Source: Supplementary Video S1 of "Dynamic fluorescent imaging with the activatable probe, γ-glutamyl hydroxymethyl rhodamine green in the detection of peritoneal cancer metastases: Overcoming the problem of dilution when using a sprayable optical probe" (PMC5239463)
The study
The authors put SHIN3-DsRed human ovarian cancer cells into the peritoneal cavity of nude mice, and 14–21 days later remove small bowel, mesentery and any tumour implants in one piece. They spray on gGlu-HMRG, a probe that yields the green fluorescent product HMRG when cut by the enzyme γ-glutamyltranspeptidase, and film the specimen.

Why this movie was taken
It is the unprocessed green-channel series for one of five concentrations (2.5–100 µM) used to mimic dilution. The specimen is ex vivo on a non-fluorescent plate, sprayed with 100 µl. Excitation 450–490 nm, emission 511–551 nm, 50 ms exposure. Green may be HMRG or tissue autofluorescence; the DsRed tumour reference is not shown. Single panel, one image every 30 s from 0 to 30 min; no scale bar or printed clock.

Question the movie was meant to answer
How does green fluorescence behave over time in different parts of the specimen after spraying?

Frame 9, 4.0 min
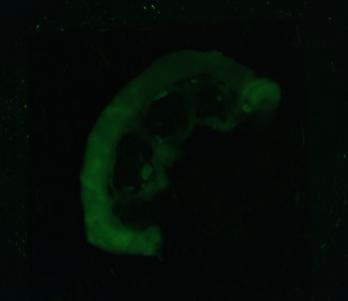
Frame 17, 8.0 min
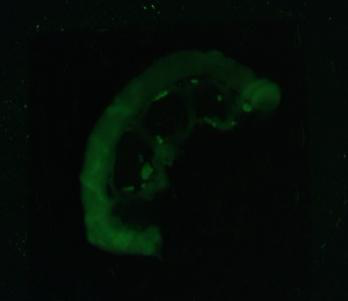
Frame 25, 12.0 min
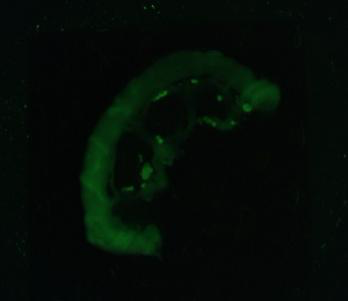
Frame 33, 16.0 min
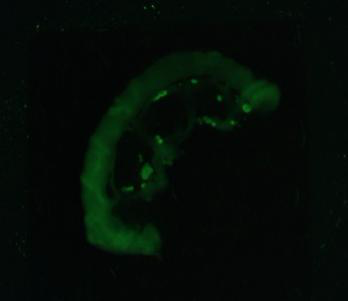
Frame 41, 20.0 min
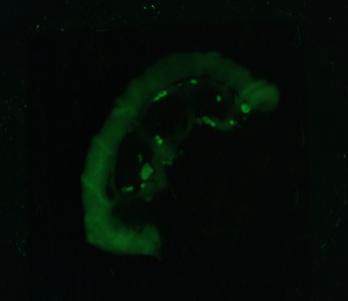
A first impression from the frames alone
Deposits on one sheet, sprayed together, fill with HMRG on separate clocks. Seen (notes): the nodule is distinct by 2 min, half filled by about 6.5 min and level by about 20 min. The strand puncta appear only at about 4.5 to 5 min, and they and the rounded focus reach half their gain at about 11 to 12 min and rise until about 26 to 28 min. Inference: a shared fall in probe across the sheet would stop them together, so local access, thickness, enzyme amount or product retention probably sets each pace. The larger nodule leads the smaller strand puncta, which does not fit a simple rule that small deposits equilibrate first. The time course of each focus could therefore carry information that one end-point image loses. Uneven spray coverage is the main ordinary alternative.

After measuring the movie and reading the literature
Tumour spots on one sheet brighten at different speeds
After one spray of a dye that tumour enzyme switches on, separate spots on the same piece of mouse gut lining reached half brightness at clearly different times in four of five films, but the films cannot tell whether dye access, enzyme or tissue type causes this.

The cause of the timing differences is untested: no immersed control, enzyme stain or depth measure exists, and the available proxy for spray coverage did not predict timing in any of three movies tested.

What is seen is sound. When probe is sprayed on gut and mesentery, deposits do not brighten together. In the main movie 10 well-timed foci have half-times from 7 to 13.5 min, each with a resampling width of about 1 min. The oval nodule is half filled at 7 min and flat by about 20. Three sites on the free strand resolve only at about 4-4.5 min and are still rising at 30. The rounded focus begins early and simply keeps climbing, so its late half-time is not a late start. Drying shifts the strand and rounded focus, and their values, though not their order relative to the nodule, depend on the measure.

A spread appears in 3 of 4 other movies and not in the fourth, which has two measurable foci. At 100 µM, 10 of 13 foci gain 30 grey levels within 2-5.5 min and three need 15-22 min. This measure is unaffected by the saturation present in nine of those foci.

The first reader was right that one shared falling supply acting on identical foci cannot set every pace. 'Larger leads smaller' does not hold in the main movie: two tiny puncta are as quick as the nodule (rho 0.08, 10 foci). At 100 µM smaller foci are nominally later (p 0.046), but that vanishes without the three late ones. I lean to local access at about 50%, because a long flat lag at high dose resembles late arrival. Evidence against includes the failed film proxy, no significant likeness between neighbours, and visible film over the late foci. Enzyme amount and product loss remain open; HMRG is poorly retained in these cells.

The nodule's identity is also unproven. Mapping Fig. 2's red panel by six foci leaves no bright DsRed on it, but the panel is tiny and errors reach 5-6 pixels. Red-negative green foci are known, 2 of 84.

The paper's maps show foci differing, and Fig. 12 prints separate points at 5 min, but every curve I opened is a mean. Per-focus timing is thus a small unreported detail of a known kind. Immersion with GGT and DsRed imaging of each focus would settle it.

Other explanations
1. Enzyme amount or cell number per focus, about 20% as main cause. For: paper links wash-in rate to GGT; the 3 late foci at 100 µM are among the smallest and dimmest. Against: hard to get a long flat lag. Untested.
2. Size. At 100 µM smaller foci are later (13 foci, rho -0.56, p 0.046), but this rests on the 3 late foci: without them rho -0.08, p 0.82, and with fixed ROI p 0.16. Main movie none; 5 µM +0.8 and 20 µM -0.8, n=4 and 5, n.s.. No consistent rule, about 5%.
3. Nodule is another tissue or DsRed-poor tumour, about 15%. For: six-focus mapping of the Fig. 2 RFP panel puts no bright red on it, only a faint spot 4-8 px away, while a red-bright patch is weakly green and slow (t50 16). Against: leave-one-out errors reach 5-6 px, tiny compressed panel, different camera, mesentery may have moved. 1 nodule only.
4. Product loss producing early plateaus (nodule, seam2, window). HMRG falls after rinsing in SHIN3. Untested here; contributory.
5. Artefact, about 10%. Drying, refocusing and drift affect strand and rounded timing; 9 of 13 foci at 100 µM and 2 of 5 at 20 µM hold pixels at or above 250, shortening their t50. Time to fixed gain is immune to saturation and still separates the three late foci.

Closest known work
Nearest: PMC5239463 (source, opened), same movies: kinetic maps, pooled curves, point spread at 5 min in Fig. 12, uneven-spray remark. Left as new: only the per-focus timing and the lack of a simple size or early-film predictor.
PMC5617415 (opened, passages): same lab and model; gGlu-HMRG above threshold in 100 of 103 RFP-positive and 2 of 84 RFP-negative foci, so red-negative green foci are rare but known. Focus timing not found in passages read.
PMC5503628 (opened, passages): HMRG declines after rinse in SHIN3 cells and extracted subcutaneous tumours; no comparison of foci on one sheet.
Abstracts only: PMC6267600 (temperature in ex vivo samples), PMC4899706 (lymph node specificity 79%).

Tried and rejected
Size as general rule: not supported; a nominal 100 µM trend depends on 3 foci. Early film brightness: no prediction, 0 of 3 movies. Neighbour similarity: 0 of 3. Brightness gain vs t50: n.s. in 3 of 3, rho -0.09, -0.70, -0.46. Sheet-wide lamp drift: plate flat. Duplicates or saturation in main: none. Satellite, streak and V patch give unstable or faint curves and are excluded from the 10 well-timed foci; 5 µM site 'a', on the bowel edge, is excluded from its range.

